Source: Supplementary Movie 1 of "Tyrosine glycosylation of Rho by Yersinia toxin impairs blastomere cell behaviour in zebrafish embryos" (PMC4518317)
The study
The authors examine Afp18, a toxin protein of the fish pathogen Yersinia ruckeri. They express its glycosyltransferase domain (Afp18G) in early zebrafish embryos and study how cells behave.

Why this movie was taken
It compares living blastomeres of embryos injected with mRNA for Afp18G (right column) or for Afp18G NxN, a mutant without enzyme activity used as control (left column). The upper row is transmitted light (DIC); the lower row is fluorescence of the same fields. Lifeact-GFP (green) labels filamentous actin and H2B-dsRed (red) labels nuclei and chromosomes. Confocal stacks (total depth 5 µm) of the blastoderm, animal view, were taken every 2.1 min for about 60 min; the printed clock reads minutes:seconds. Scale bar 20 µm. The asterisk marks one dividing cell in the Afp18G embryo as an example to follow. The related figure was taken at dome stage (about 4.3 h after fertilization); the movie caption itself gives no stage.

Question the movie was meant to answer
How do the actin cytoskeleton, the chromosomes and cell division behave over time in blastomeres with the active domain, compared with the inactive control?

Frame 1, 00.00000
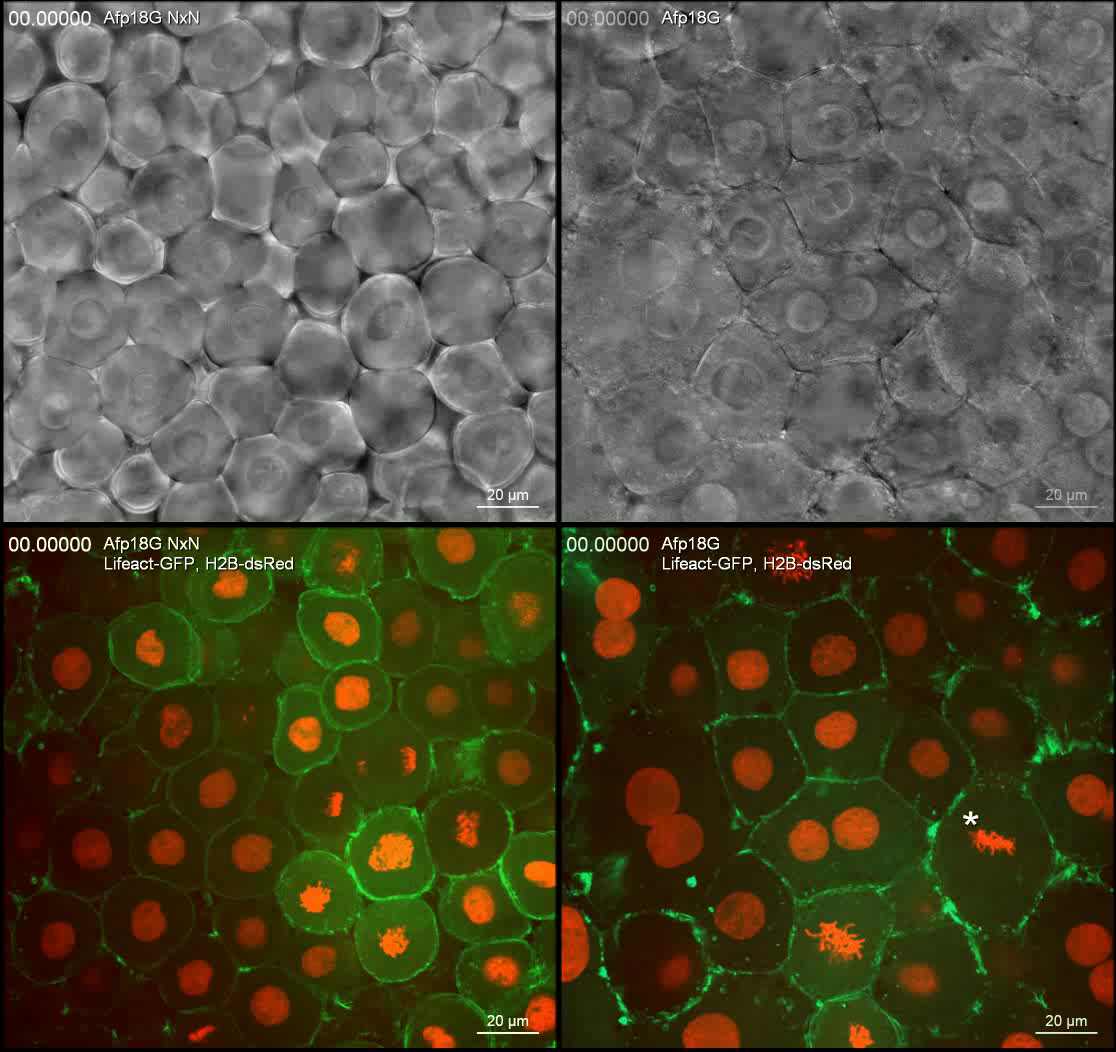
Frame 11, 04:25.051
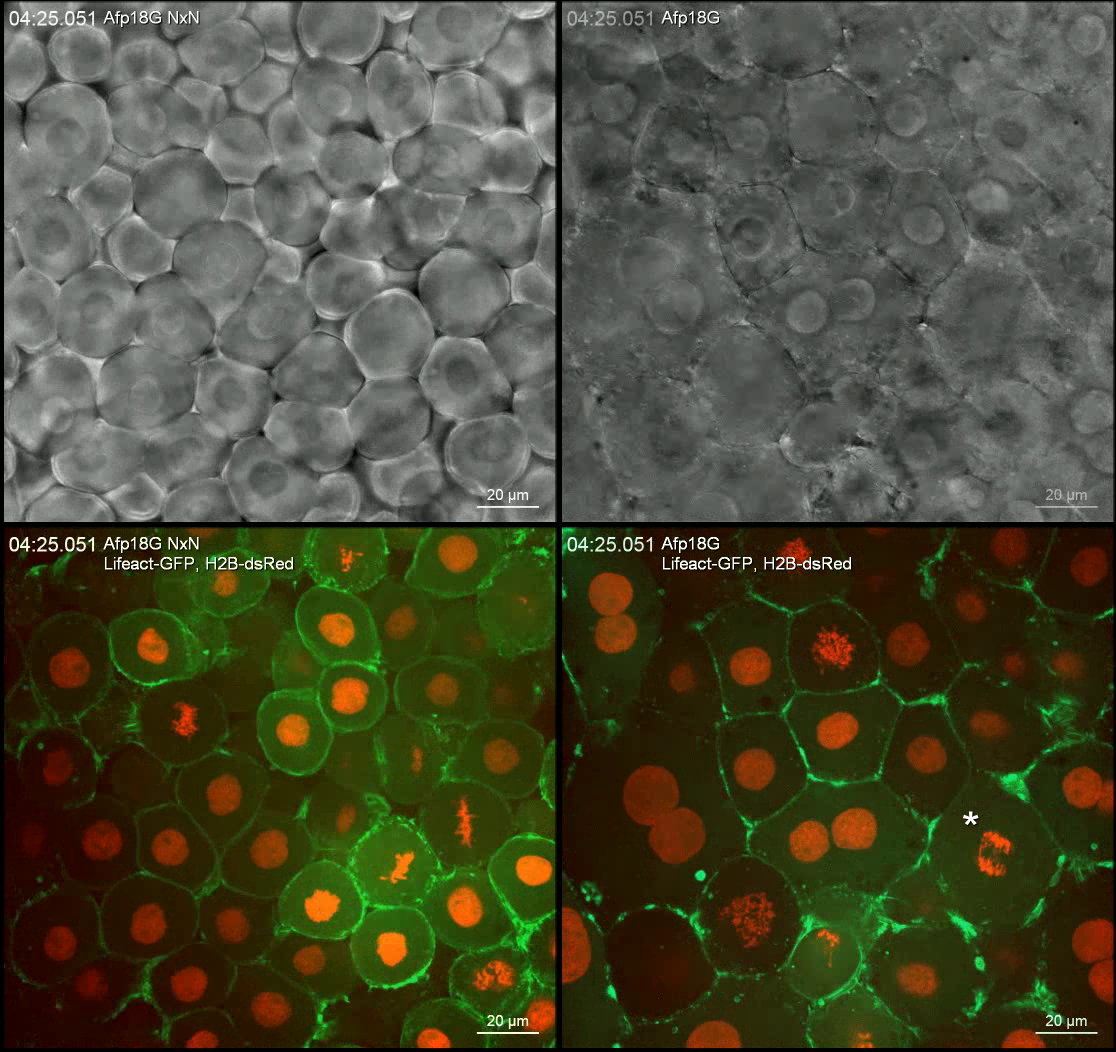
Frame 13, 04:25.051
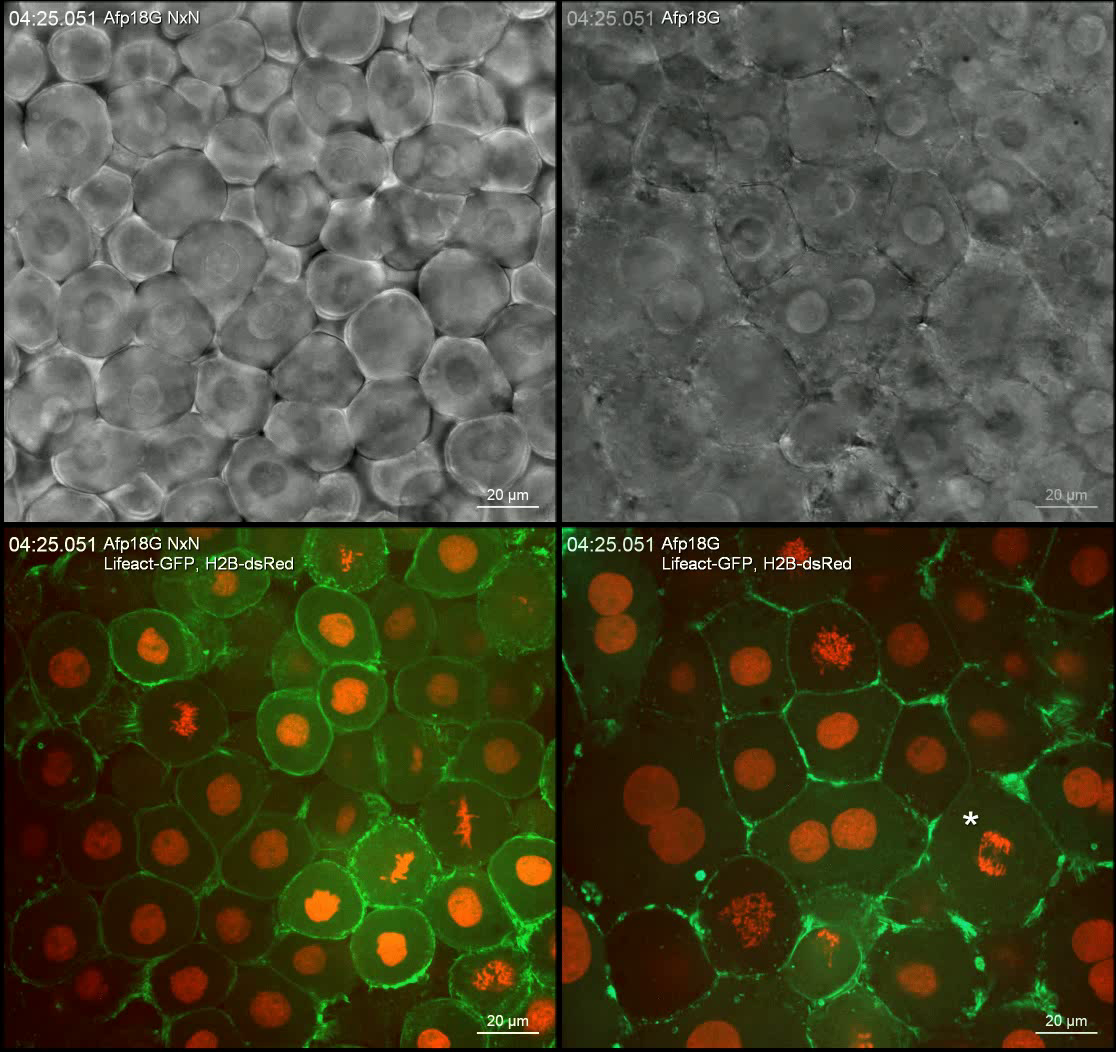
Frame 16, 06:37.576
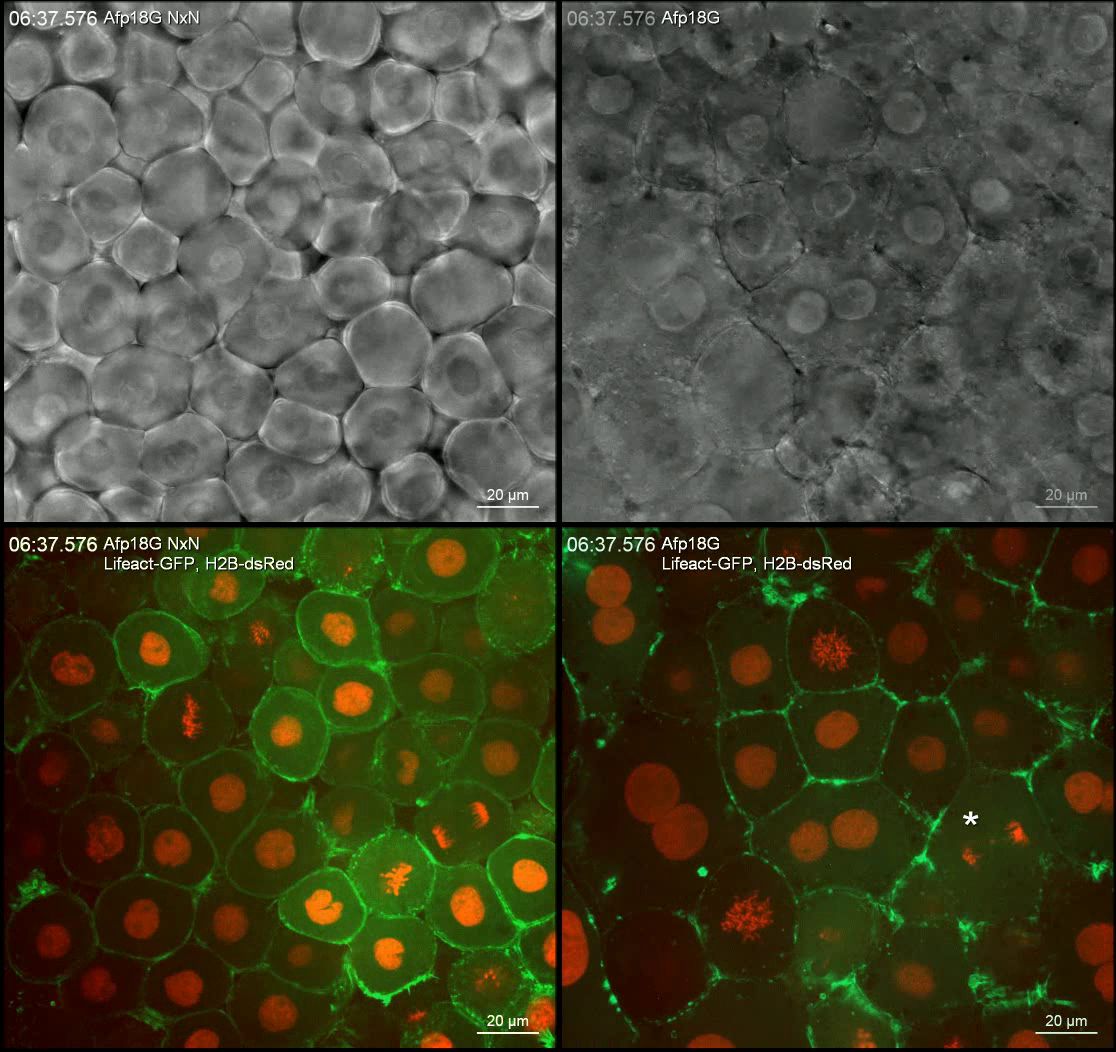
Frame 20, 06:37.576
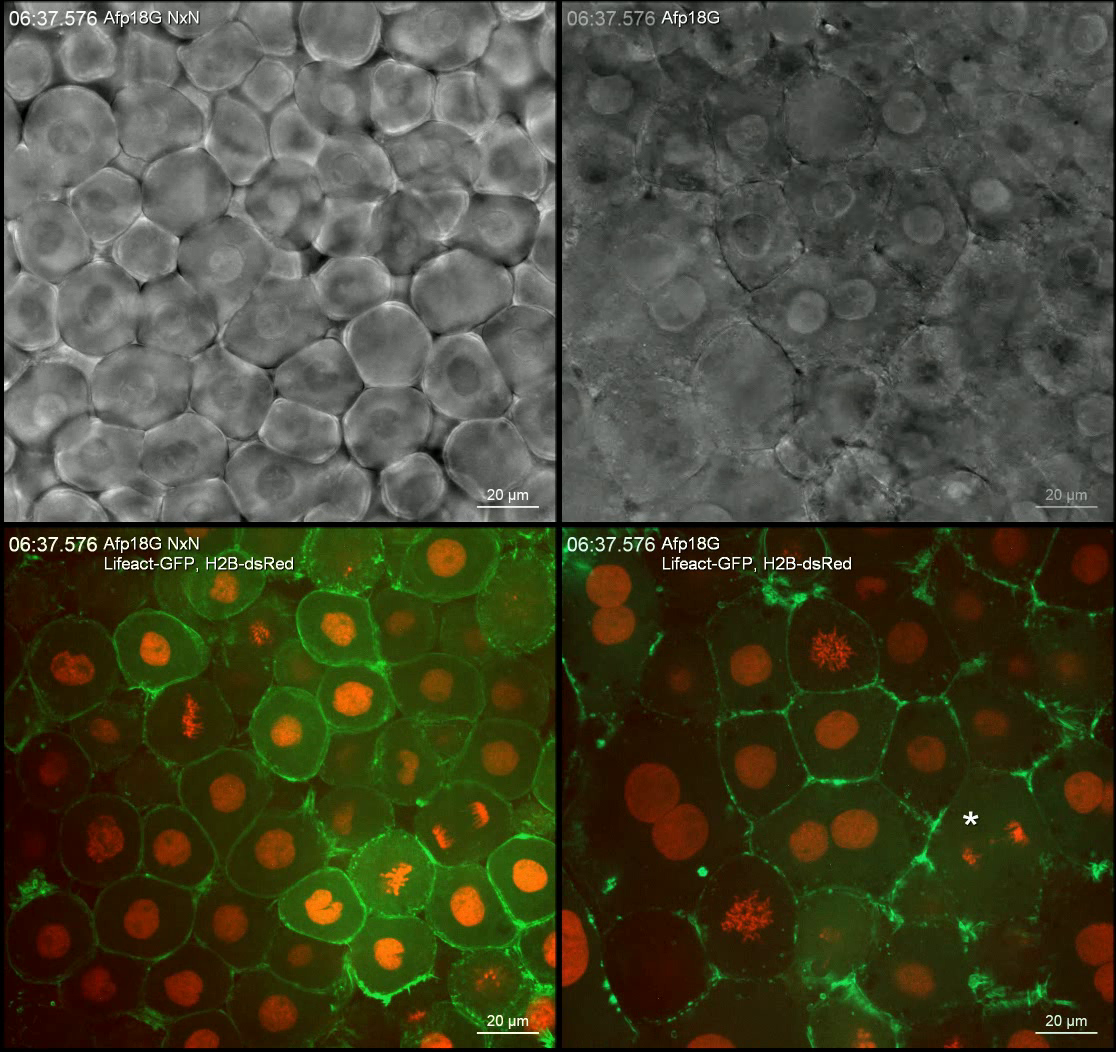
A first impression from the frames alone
Cells with a single visible nucleus also spend a long time in mitosis, so doubled nuclei alone may not explain the delay. Seen: the lower cell condenses by 4:25, keeps an unseparated figure to about 22:05, and shows one smooth nucleus by 26:30. The other cell condenses at 22:05, holds a plate from 24:17 to about 41:57 (beyond this frame range) and then smooths without visible sets. Most followed controls go from condensation to separated sets in a few intervals. Known: a spindle assembly checkpoint delay lengthens mitosis, and early zebrafish blastomeres have a weak checkpoint before the mid-blastula transition. Inference: altered cortex, flattened geometry or hidden extra ploidy may slow spindle completion.

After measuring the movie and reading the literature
Toxin-treated single-nucleus embryo cells linger in division
In one zebrafish embryo making the toxin domain Afp18G, all five timed cells with one visible nucleus spent longer in division (about 9 to 18 minutes) than the 12 timed control cells (4.4 to 6.6 minutes), and one of the five appears to have stopped dividing without separating its chromosomes; the cause is untested, though hidden extra chromosome sets are the likeliest.

What cannot be tested here comes first: no DNA content, spindle marker, checkpoint inhibition, full-depth stack or second embryo. The cause is therefore inferred.

The delay is seen. The movie holds 28 time points 2.21 min apart. In the control embryo 11 of 12 timed mitoses took 6.6 min from nuclear breakdown to anaphase, one 4.4. In the Afp18G embryo, 5 of 5 timed single-nucleus cells were slower: 8.8, 11.0, 13.3, about 17.7, and at least 15 min without anaphase. Anaphase was directly visible in only one of these; two end points rest on the figure fading. The effect is graded and the fastest cell is near control.

The two named cells differ. The upper held an edge-on plate from 26 to 35 min, then loosened into one lobed nucleus; no sets appeared, and its H2B signal afterwards matched that before. Separated control sets carried about 0.4-0.8 of the parental signal, but the measure fluctuates and import can refill a nucleus, so this is supportive only. I read it as exit without segregation in 1 of 5 cells; checkpoint slippage is inferred. The lower cell was face-on; its signal fell and returned, and face-on control cells also go from rosette to one smooth nucleus. Its missing anaphase says nothing.

One visible nucleus is not proof of normal ploidy. The asterisk cell separates chromosomes, fails to cleave and restores one bilobed nucleus; the left-flank cell turns two nuclei into one. All five Afp18G nuclei (133-206 um2) exceed the ten control nuclei (80-129), and duration rises with area across seven Afp18G mitoses (rho 0.87, with two minimum values). Against a simple area rule, controls show no gradient and a 129 um2 control took 6.6 min against 11.0 for a 133 um2 Afp18G cell. I favour hidden ploidy at about 50%. Mouse blastomeres made tetraploid by blocking cytokinesis show an Mps1-dependent delay, and the zebrafish checkpoint works before dome. Direct cortical effects, geometry and embryo-wide slowing remain.

So doubled nuclei alone may not explain the delay, but doubled genomes may. The paper says mitosis progressed normally and shows one Afp18G cell from metaphase; I found no timing in the text passages, Figs 3-5 or supplement. The movie qualifies that statement for these cells only. The deciding test is full-depth timing against measured DNA content, with Mps1 inhibition, in cells whose first toxin-exposed mitosis is still diploid.

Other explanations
1. Direct effect of RhoA loss/altered cortex on the spindle, independent of ploidy: about 22%. For: a 133 um2 Afp18G cell is slower than a 129 um2 control; cortical tension can affect the checkpoint (PMC6395754), but there it is excess tension, and relaxing actomyosin rescued it. Against: one Afp18G cell takes 8.8 min, close to control, in the same field (toxin dose per cell unknown).
2. Flattened or crowded geometry, or large cell size alone: about 13%. For: wide cells, large projected nuclei. Not separable from ploidy here; no depth data.
3. Embryo-wide slowing (temperature, phototoxicity, sick embryo): about 15%. For: 5 of 5 and 2 of 2 Afp18G cells are slow and there is one embryo per condition. Against: two-fold spread among neighbours in one field.
4. Section artefact: does not explain the long duration, but explains the lower cell's missing sets at least as well as true non-segregation, since face-on control cells look the same. Unlikely for the upper cell, whose plate is edge-on, though some depth tilt at 42-46 min is not excluded.

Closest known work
PMC6811537 (opened), the nearest: mouse embryos made tetraploid by latrunculin cytokinesis block; mitosis prolonged in a checkpoint (Mps1)-dependent way, with binucleate and then single-nucleus tetraploid divisions studied. Same: blocked cytokinesis, vertebrate blastomeres, longer breakdown-to-anaphase. Differs: mouse, acentriolar, drug. Left as new: the same kind of delay in zebrafish cells with a Rho-modifying toxin, and 1 of 5 single-nucleus cells apparently leaving mitosis unsegregated.
PMC4351100 (opened): zebrafish checkpoint absent before, present after, the mid-blastula transition (nocodazole); no polyploidy or Rho.
PMC6395754 (opened): DIAPH1 phospho-mutant raises cortical tension and delays anaphase via the checkpoint in human cells; opposite sign to RhoA loss.
PMC10185344 (opened): ROCK inhibition gives cytokinesis failure and multipolar spindles in BRCA2-deficient cells; passages read give no mitotic timing.
PMC4808040 (opened): Mps1 depletion shortens mitosis in tetraploid tumour cells.
Abstracts only: PMC7877541, PMC2686166.

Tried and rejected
Enhanced DIC for hidden second nuclei: none seen, but contrast and compression are too poor to count. Red signal to decide segregation in the lower cell: uninformative, it dips and recovers. The new cell appearing below the lower cell at 37-42 min as its sister: origin not visible, left open. H2B signal as DNA content between cells: rejected, expression is mosaic. Set segmentation failed for part of C1 and C2; these were not used. Nuclear area as a full explanation: not upheld, controls show no gradient and 129 v 133 um2 cells differ 6.6 v 11.0 min. Not timed: Afp18G cells already in mitosis at the start (including the asterisk cell), a top-right one that leaves the field, and some control mitoses at edges or depth; selection bias is possible.

